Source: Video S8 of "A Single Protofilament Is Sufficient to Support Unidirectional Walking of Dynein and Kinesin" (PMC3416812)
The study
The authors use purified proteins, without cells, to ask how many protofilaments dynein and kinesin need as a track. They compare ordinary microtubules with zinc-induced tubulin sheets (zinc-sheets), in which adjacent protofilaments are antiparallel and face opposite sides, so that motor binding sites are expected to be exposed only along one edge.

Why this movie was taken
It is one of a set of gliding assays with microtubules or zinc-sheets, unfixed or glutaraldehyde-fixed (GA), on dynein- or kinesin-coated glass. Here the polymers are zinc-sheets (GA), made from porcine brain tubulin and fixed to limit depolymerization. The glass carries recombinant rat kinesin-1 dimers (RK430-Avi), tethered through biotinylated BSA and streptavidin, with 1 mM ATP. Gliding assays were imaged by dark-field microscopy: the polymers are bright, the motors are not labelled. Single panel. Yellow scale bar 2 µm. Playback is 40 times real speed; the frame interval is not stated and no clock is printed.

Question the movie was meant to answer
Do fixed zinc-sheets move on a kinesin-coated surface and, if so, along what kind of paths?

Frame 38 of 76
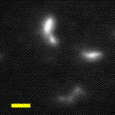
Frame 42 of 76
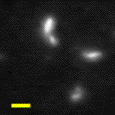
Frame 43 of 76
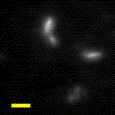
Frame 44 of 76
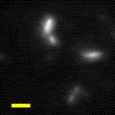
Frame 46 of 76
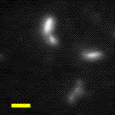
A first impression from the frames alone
The sheet seems to keep rotating while its forward travel is held up. The heading is slightly below rightward entering the jam. The merged bright patch then creeps only about 0.5 µm over frames 39-42 but tilts up and right, and the sheet emerges nearly straight up. From about frame 37-38 to 47 the heading changes by roughly 140 degrees, about 15 degrees per frame, close to the free-gliding rate, although less distance is covered. A fixed bend should turn a sheet mainly per distance travelled; off-centre motor pulling can apply torque even when the sheet is blocked. This leans toward edge pulling, but contact with the neighbour could also have swung the sheet round.

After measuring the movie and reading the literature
Blocked tubulin sheet turns unevenly, then glides on
In the one collision seen, a small tubulin sheet circling on kinesin-coated glass is held up by another sheet for about three frames and leaves turned about as far as its usual rhythm predicts, but the images do not show steady turning while it is blocked.

The test that the torque claim needs, a sheet stalled against a known wall or bead with its angle resolved, cannot be run on this movie. The two-object fit that the first reader asked for was run, and it came out against steady rotation, within limits given below. Everything here rests on one event.

A small fixed tubulin sheet circles anticlockwise on kinesin-coated glass and runs into a larger stationary sheet. The hold-up is real: free gliding covers 5.1 px per frame, but frames 40 to 43 cover only 3.1 px, after which normal speed returns. The heading turns 141° from 37 to 47, the bottom of the free range, so the usual turn per unit time is roughly kept.

Distance explains most of that turn. A fixed bend at the sheet's own free curvature gives 127 of 141°, or 143 of 171° from frame 36. At the sharpest free curvature it gives 137° or 155°, so the longer window keeps about 16° unexplained.

The axis does not advance steadily. With the neighbour held fixed it goes from about 170° (37-38) to 112° at 40, against the gliding sense, and returns to about 178° at 43. Steady turning predicts 27, 42 and 57° at 40-42. Pasted controls were recovered within 13°. A further check weakens the exact numbers: letting the neighbour rotate by 10° fits about as well at 40-42 and reads 142, 148 and 173°. The backward swing is then 30-60° and the forward turn over 40-43 about 40-65°. Models that move the axis toward the steady prediction fit worse.

Against my reading, some turning in the gliding sense with little travel is present in the images, and turn per frame is near normal. Against any reading, overlap brightness doubles at 41-42, the sheet is nearly round at 42, gain drops at 43, and the sheet is almost invisible at 43-45.

In S7, the only other contact found, an unfixed sheet crossing an aggregate nearly kept its heading where about 110° of free turn was expected, though it did not stall and was obscured midway. The same S8 sheet later turns clockwise, so its turning sense does not mark a fixed driving edge.

The source reports circular and figure-eight paths and curvature, not collisions. Pause then redirection, and rotation of pinned filaments, are known in related systems. Contact steering of a curved glider is the best reading; its cause is inferred, not shown.

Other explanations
(1) Motor torque continuing while blocked (first reader), about 10%. For: net turn per frame near the free rate; forward swing at 40-43. Against: axis 75-110° from the steady-turning prediction at 40-42 with a still neighbour, and models that bring it closer fit worse; first swing is opposite; excess over a fixed bend is small. The needed tests (wall or bead stall, single-sheet torque, resolved angle at 43-45) cannot be run on this movie.
(2) Optical or shape effect, about 20%: a neighbour that moves or deforms, a small sheet that folds or tilts, or non-additive brightness. For: flux doubling, gain drop at 43, intensified CCD, and a 10° neighbour rotation shifts the mover's angle by 4-29° in the well-fitting direction, +10°, and up to 62° in the worse-fitting direction, -10°. Against: non-additive overlap alone gave errors within 13°.
(3) Fixed bend with path noise: explains most of the net turn, not the swing; included in the best explanation.
(4) Fixed turning sense set by one edge: weakened, since the same sheet turns clockwise at 9-11°/frame after about frame 54.

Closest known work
Nearest opened: PMC5522458 (passages): on kinesin, gliding microtubules seen by HS-AFM suddenly change direction after a short pause, linked there to splitting at the leading end; it cites circular motion of protofilament bundles. Same: pause, then new direction. Differs: no sheet and, in the passages read, no collision. Left as new: only one example of a zinc-sheet held up by a neighbour.
PMC12056559 (opened, passages): simulated filaments pinned at one end over motors rotate, beat or fluctuate, so turning without advance is expected. Differs: flexible, permanently pinned, simulated.
PMC3416812 (source, opened): same movie, no collision analysis.
PMC9767927 and PMC11129142: title and opening only; nanorod yaw from motor torque, and filament collisions and topography guiding gliding.
Kamimura and Mandelkow's zinc-sheet gliding paper is cited by the source, was not found by search and was not read.

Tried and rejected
Static-template subtraction; single-Gaussian tracking, axis v heading sd 14.5° before contact and 24.0° after, so post-contact axes are less reliable; fixed-width angle profiles, control rms 12°; free-width fits with non-additive controls; neighbour allowed to rotate, which widened the angle ranges and weakened my first claim of a firm 60° backward swing. Moment-based axes roughly agreed at 40-41 (113°, 131°) but the blob was nearly round at 42 (8°, ratio 1.08) and poor at 43-49. Neighbour brightness looked slightly raised afterwards (box residual -883 ± 481 to +483 ± 403 against 13777), suggestive of a shape change or deposit, not established.

